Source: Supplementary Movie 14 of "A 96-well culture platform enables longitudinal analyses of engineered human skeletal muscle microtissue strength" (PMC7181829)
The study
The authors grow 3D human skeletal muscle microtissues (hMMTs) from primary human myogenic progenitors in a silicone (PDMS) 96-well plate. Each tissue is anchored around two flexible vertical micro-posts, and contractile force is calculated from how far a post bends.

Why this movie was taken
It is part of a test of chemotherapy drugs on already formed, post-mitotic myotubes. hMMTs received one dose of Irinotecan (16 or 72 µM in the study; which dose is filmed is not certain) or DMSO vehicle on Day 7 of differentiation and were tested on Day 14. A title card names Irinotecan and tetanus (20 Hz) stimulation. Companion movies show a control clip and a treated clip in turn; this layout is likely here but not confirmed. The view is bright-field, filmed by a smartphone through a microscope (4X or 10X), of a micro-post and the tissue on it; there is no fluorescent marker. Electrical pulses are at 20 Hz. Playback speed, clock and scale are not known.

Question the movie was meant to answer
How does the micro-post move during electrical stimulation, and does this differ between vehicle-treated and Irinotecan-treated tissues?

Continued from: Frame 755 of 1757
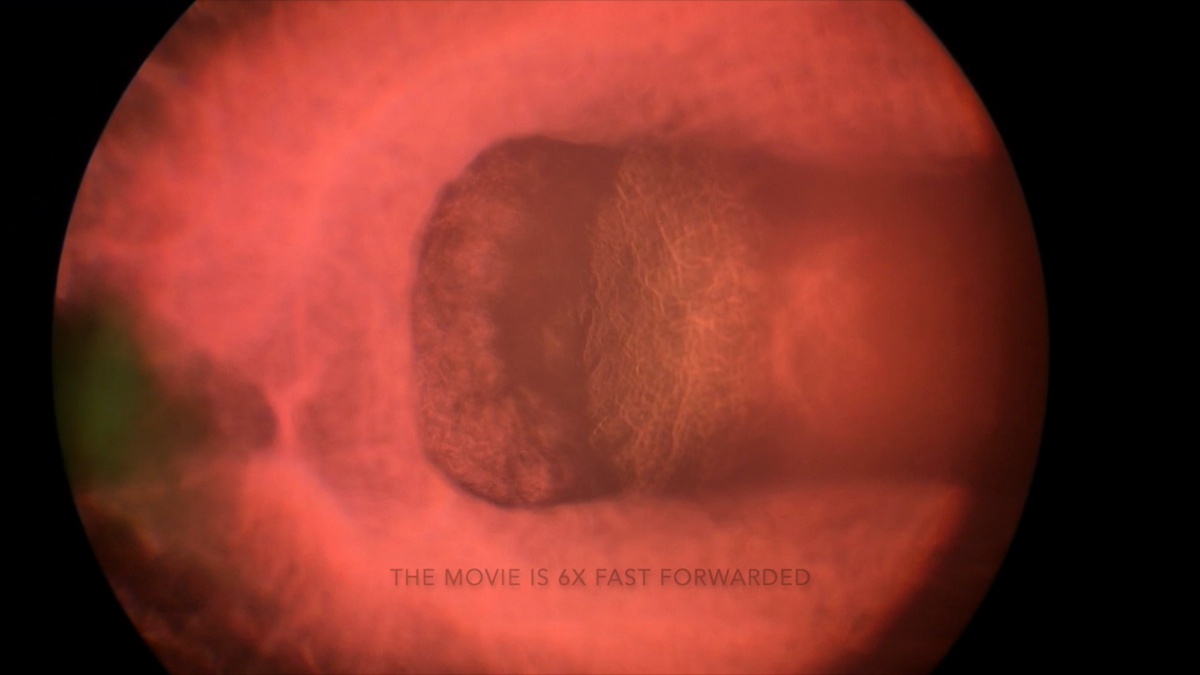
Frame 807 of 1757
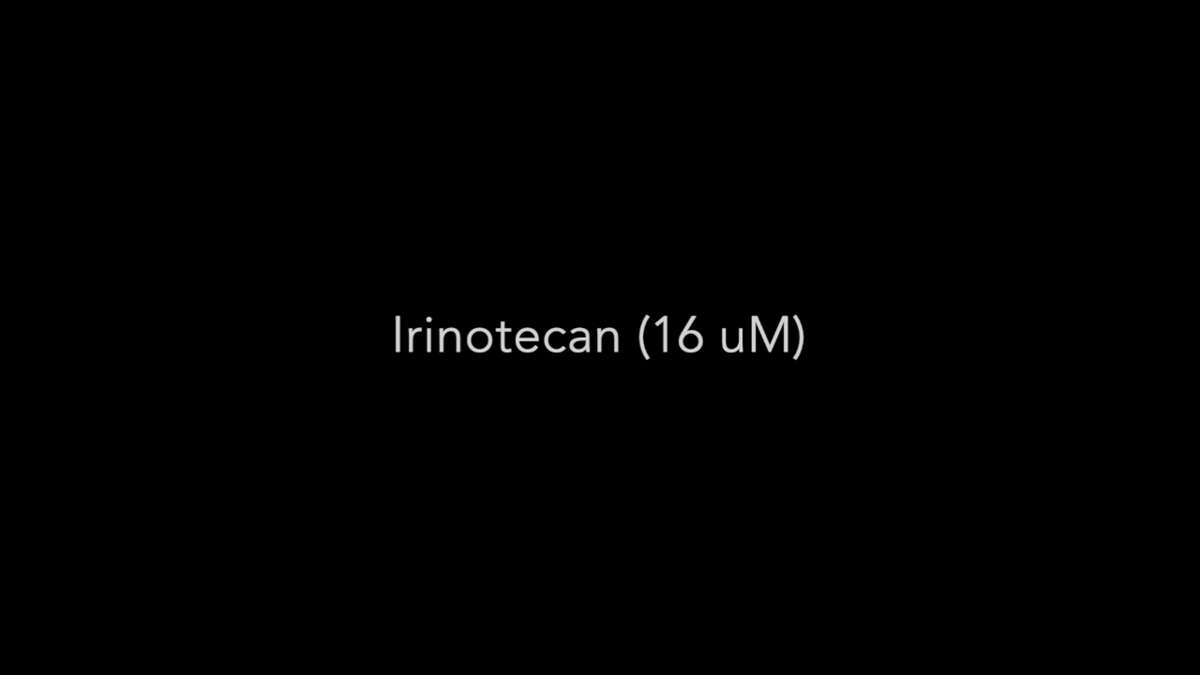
The control muscle ends its part of the movie by relaxing almost fully, so its last pull left no obvious contracture. The outer margin makes about four-fifths of its outward return in the first nine frames, within roughly 1.8 s of real time if playback is 30 frames per second, then creeps most of the rest of the way. The fast phase probably reflects cross-bridges detaching as SERCA lowers calcium. The slow tail could be residual calcium clearance or viscous recoil of the matrix. The fibrous patch returns together with the margin, again consistent with post tilt.

The next tissue is now named as Irinotecan, 16 µM, the lower of the two doses in the study; whether the higher one is also filmed is not yet known. Irinotecan is a prodrug, and how much SN-38 these myotubes make is unknown. A force deficit at this dose could therefore come from impaired transcription or metabolism without obvious myotube death. The treated muscle has not yet appeared.

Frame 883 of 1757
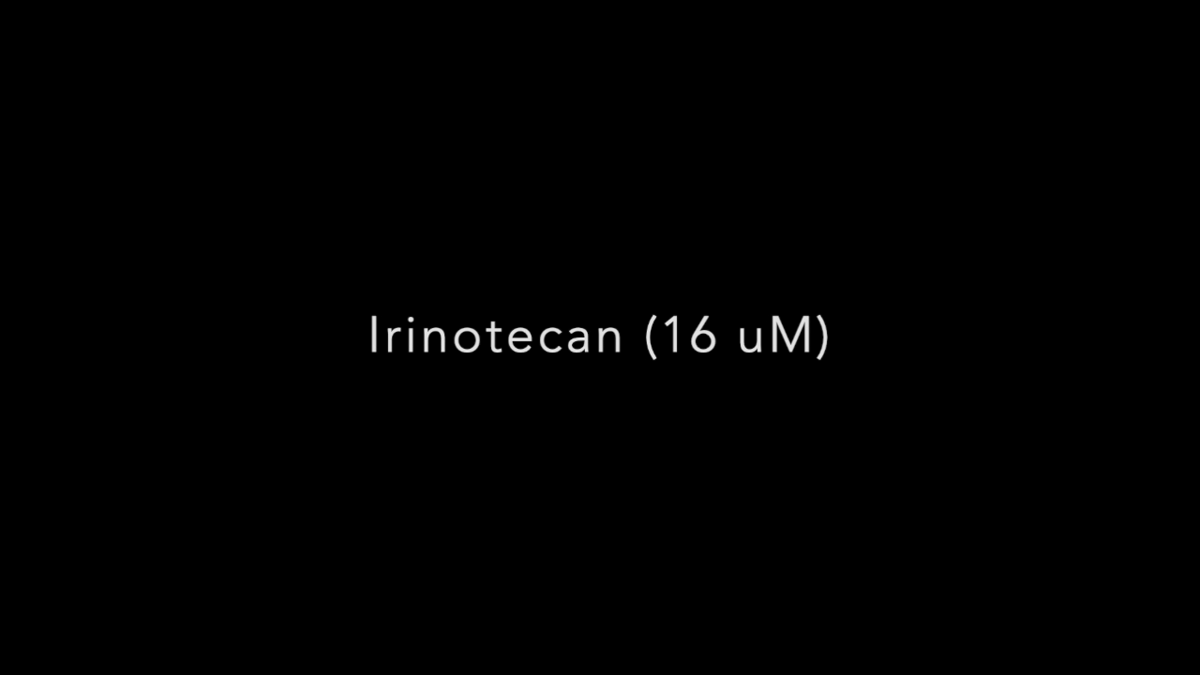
The Irinotecan-treated muscle is still hidden behind its label, so its resting tension and tetanic pull remain unknown and no earlier reading changes.

One candidate mechanism is worth holding ready. In other post-mitotic cells, notably neurons, blocking topoisomerase I lowers expression of very long genes most, because the polymerase stalls before reaching their ends. Several proteins that myotubes need for force come from long genes, including titin, nebulin, dystrophin and the ryanodine receptor. If SN-38 acts this way here, a week of exposure could leave myotubes alive but with poorly built sarcomeres or weaker calcium release, although existing proteins may last long enough to mask the loss.

The control's repeatable pull, largely held and then fully released, is now the comparison. A shallower bend would suggest fewer or weaker cross-bridges, but could not identify which protein failed.

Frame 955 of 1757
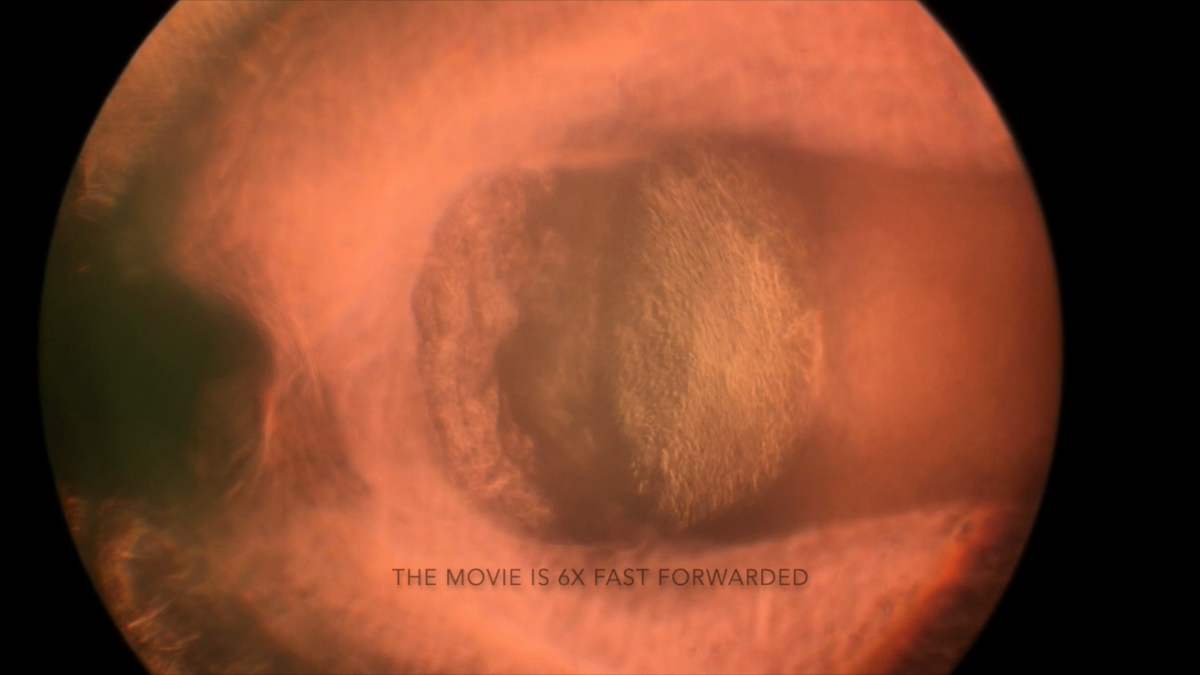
The Irinotecan-treated muscle is alive enough to contract: after a quiet rest, it pulls its post inward. The post holds still for about 45 frames, 9 s of real time if playback is 30 frames per second, then shifts along the tissue within the last few frames while the well stays fixed. This fits a 20 Hz train, so a week after 16 µM drug some myotubes probably still release calcium and have working cross-bridges. Pulse timing is not shown. Force may still be building, as the control's did after its early step, so a deficit cannot be judged yet.

The tissue band remains continuous around the post, arguing against wholesale loss, although bright-field cannot count myotubes or show sarcomeres.

The inner patch moves as far as the margin, as in the control. Both have a coarse, cast-looking texture, so what I called a fibrous tissue patch and tissue margin may be silicone, probably the surface of the post itself, which would fit a post moving as one piece.

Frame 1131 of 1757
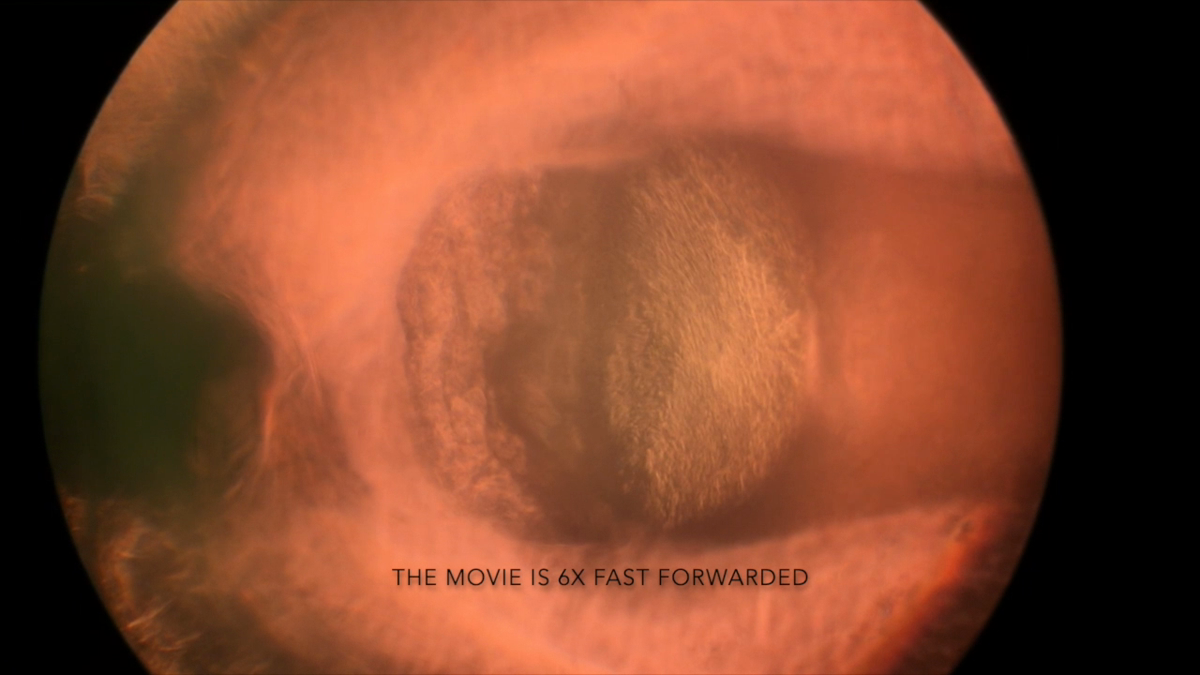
The Irinotecan-treated muscle deepens the pull already under way, relaxes, then contracts and releases twice more, so some of its myotubes can still cycle between activation and relaxation. The outer margin returns outward, shifts inward nearly to its earlier depth, recoils, pulls in a little less far, and ends at rest. The rest positions nearly coincide, giving no sign of contracture or slippage. SERCA therefore probably still clears enough calcium between trains for cross-bridges to detach and the silicone to recoil.

The three peaks fall by about a tenth from first to third, a mild fatigue much like the control's. Each pull moves the post by about 6 to 7% of its width, against about 16% in the control's first pull, so this tissue makes well under half the bend. That is a smaller active force if the posts are equally stiff and the tissues sit at the same height, though one tissue cannot show the drug is the cause.

The inner patch moves together with the margin, favouring a bending post.

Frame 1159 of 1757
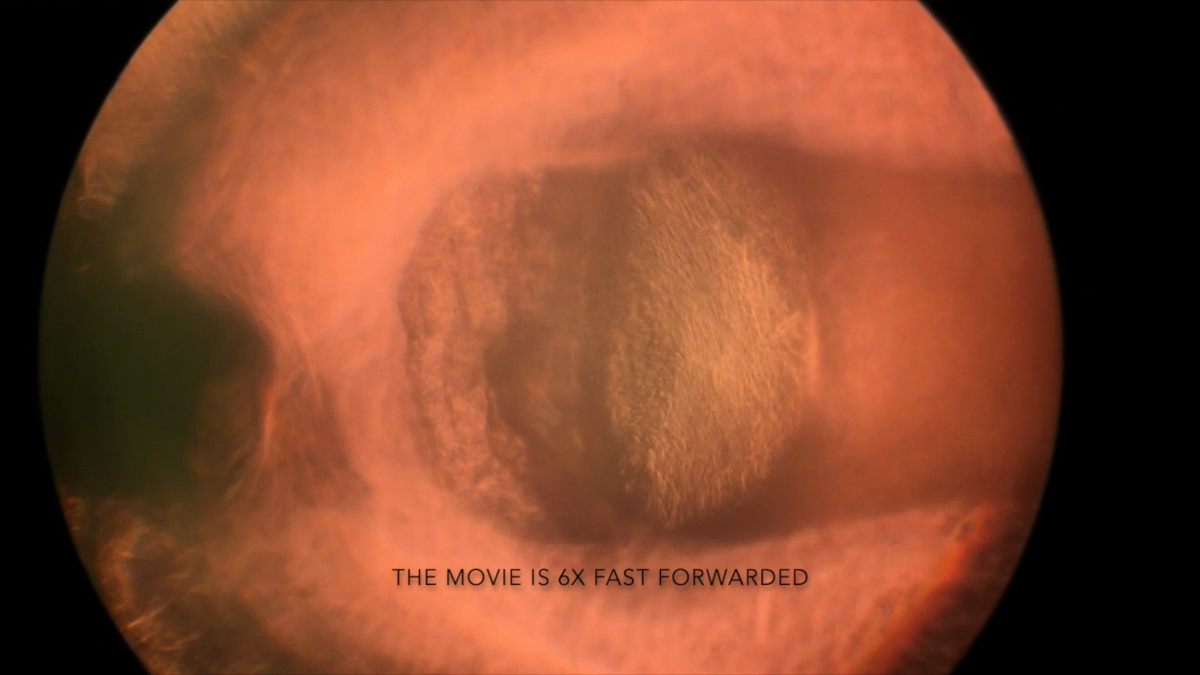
The Irinotecan-treated muscle goes through a complete contraction in this interval, giving the clearest single pull and release of this tissue so far. From rest, the post covers over half its inward travel in five frames and most of it in nine (about 1.8 s of real time if playback is 30 frames per second). It then keeps creeping inward, with no sag, for about 14 more frames. That step and slow climb fits a 20 Hz tetanus in which the surviving myotubes keep enough calcium on troponin to sustain cross-bridge force.

Release is half complete in about three frames and more than four-fifths complete in six, with a small remainder still to go. The control took some seven to ten frames to release halfway. Slow calcium reuptake therefore looks unlikely as a major defect, and SERCA is probably clearing calcium adequately, although a smaller bend means less stretched silicone and matrix to recover. The peak is now about a fifth below this tissue's first, so the mild fatigue is continuing. Any force deficit would more likely lie in how much force the myotubes make than in releasing it.

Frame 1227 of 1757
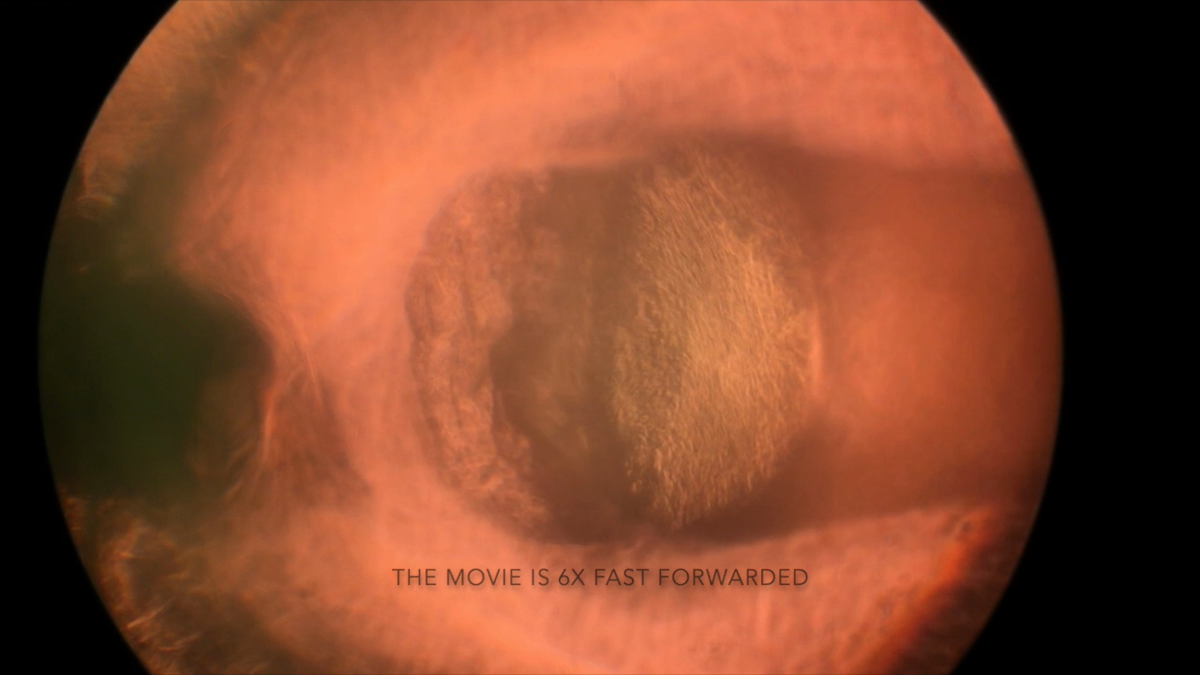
The Irinotecan-treated muscle rests, then contracts once more and has partly let go by the end. The post stays at its relaxed position for about 45 frames, 9 s of real time if playback is 30 frames per second. This suggests little spontaneous or residual contraction, with calcium kept low between stimuli. The post then shifts inward by a little over a twentieth of its width, so the surviving myotubes can still be recruited. This peak is nearly a quarter below the tissue's first, and each pull has been weaker than the last, so mild cumulative fatigue is likely; the control faded by about 14% over five pulls.

By the end the post has moved back outward by about two-fifths of that travel. This is probably relaxation caught midway, with SERCA lowering calcium and cross-bridges detaching, because it begins after about the same length of pull as before and is as steep as the earlier releases. The inner patch moves inward and back in step with the margin, as expected for a bending post.

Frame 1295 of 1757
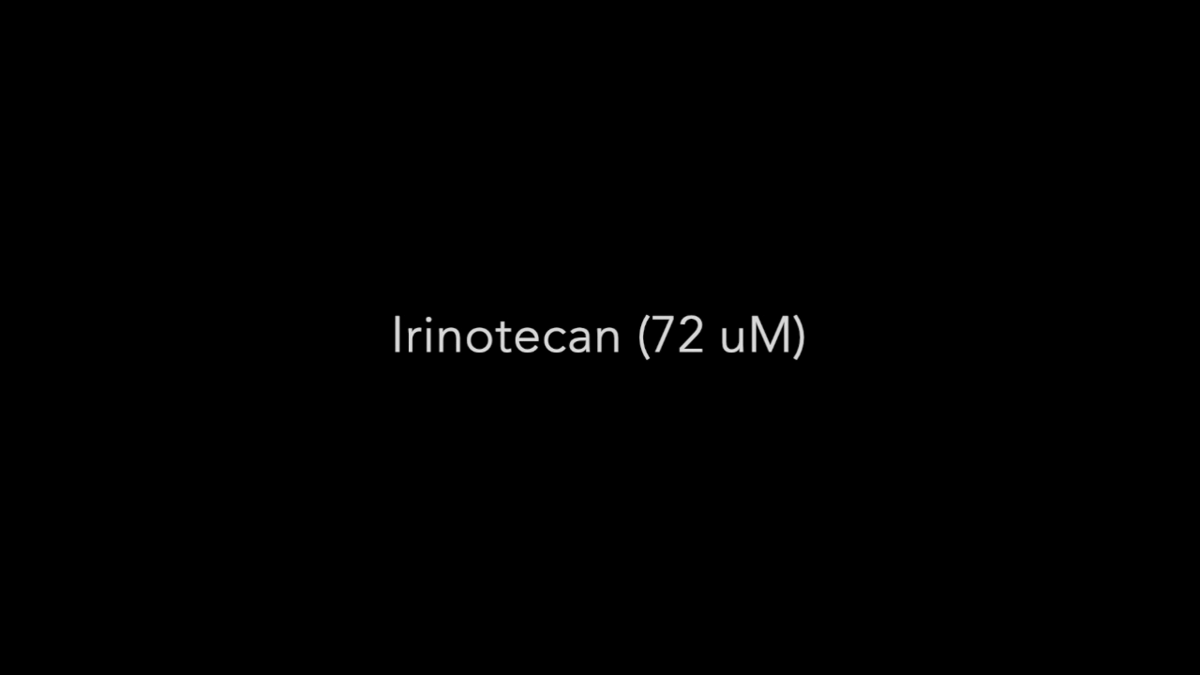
The muscle treated with 16 µM Irinotecan finishes relaxing and stays at rest until its sequence ends. The post's outer margin and inner patch return together to the relaxed position, with less than a tenth of the travel left after about seven frames, and then hold nearly still for some 30 frames (roughly 6 s of real time if playback is 30 frames per second). This confirms that the partial return was relaxation rather than sag in a continuing train. SERCA probably cleared enough calcium for the remaining cross-bridges to detach, with no visible contracture.

The next tissue is named as Irinotecan, 72 µM, so both doses are filmed. At 4.5 times the concentration, myotubes may form more SN-38, unless the carboxylesterases that convert the prodrug are limiting. A smaller pull than at 16 µM would suggest dose-dependent injury, though with one tissue per dose only weakly. The 72 µM muscle has not yet appeared.

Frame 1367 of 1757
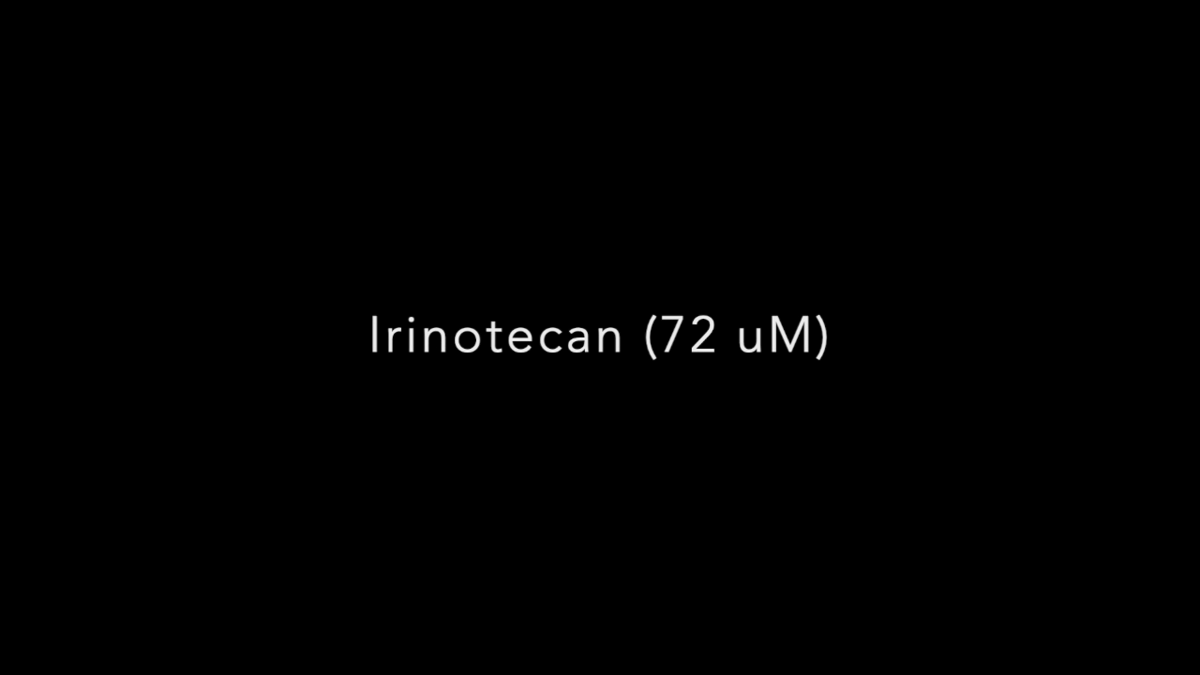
The muscle given 72 µM Irinotecan is still hidden behind its label throughout this interval, so its resting tension and response to 20 Hz pulses remain unknown and no earlier reading changes.

When it appears, a post that looks still would need careful reading. The 16 µM tissue moved its post only about 5 to 7% of the post's width, so a further large loss of force could leave movement too small to see by eye. Apparent stillness would therefore not prove that the myotubes are dead: living myotubes could fail to fire action potentials, release too little calcium, or have too few intact sarcomeres. A thinned or broken tissue band would point more toward myotube loss, whereas an intact band on a still post would favour failed activation or force generation, although matrix can keep the band's shape after cells are lost.

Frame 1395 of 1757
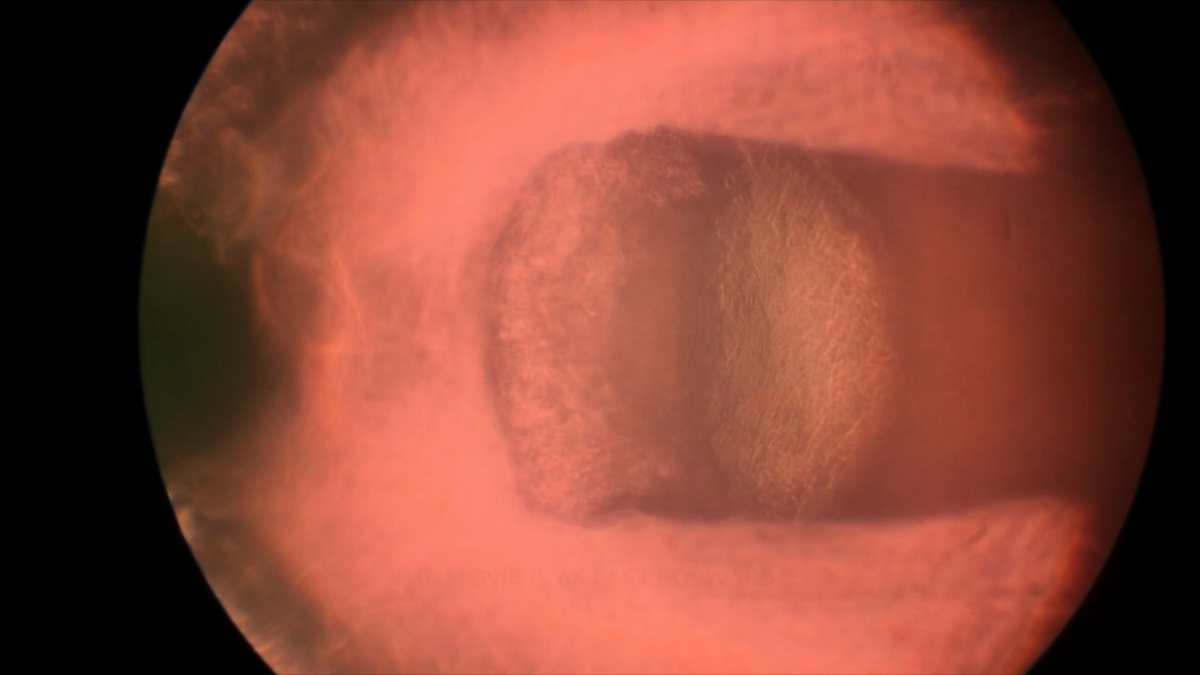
The muscle given 72 µM Irinotecan is now in view, and enough of it survives to form a continuous band around the post and away toward the other post, with no break or severe narrowing at this end. That argues against wholesale collapse of the tissue a week after the higher dose. It does not show living myotubes, since fibrin and other matrix could keep this shape after cells die, and bright-field resolves neither membranes nor sarcomeres here.

The band still wraps the post, so a path for force to reach the silicone probably remains. If the post stays still during pulses, failed excitation, calcium release or cross-bridge force would then be likelier than lost anchorage. With only one view so far, neither active contraction nor resting tension can be judged, because the post's unloaded position is unknown.

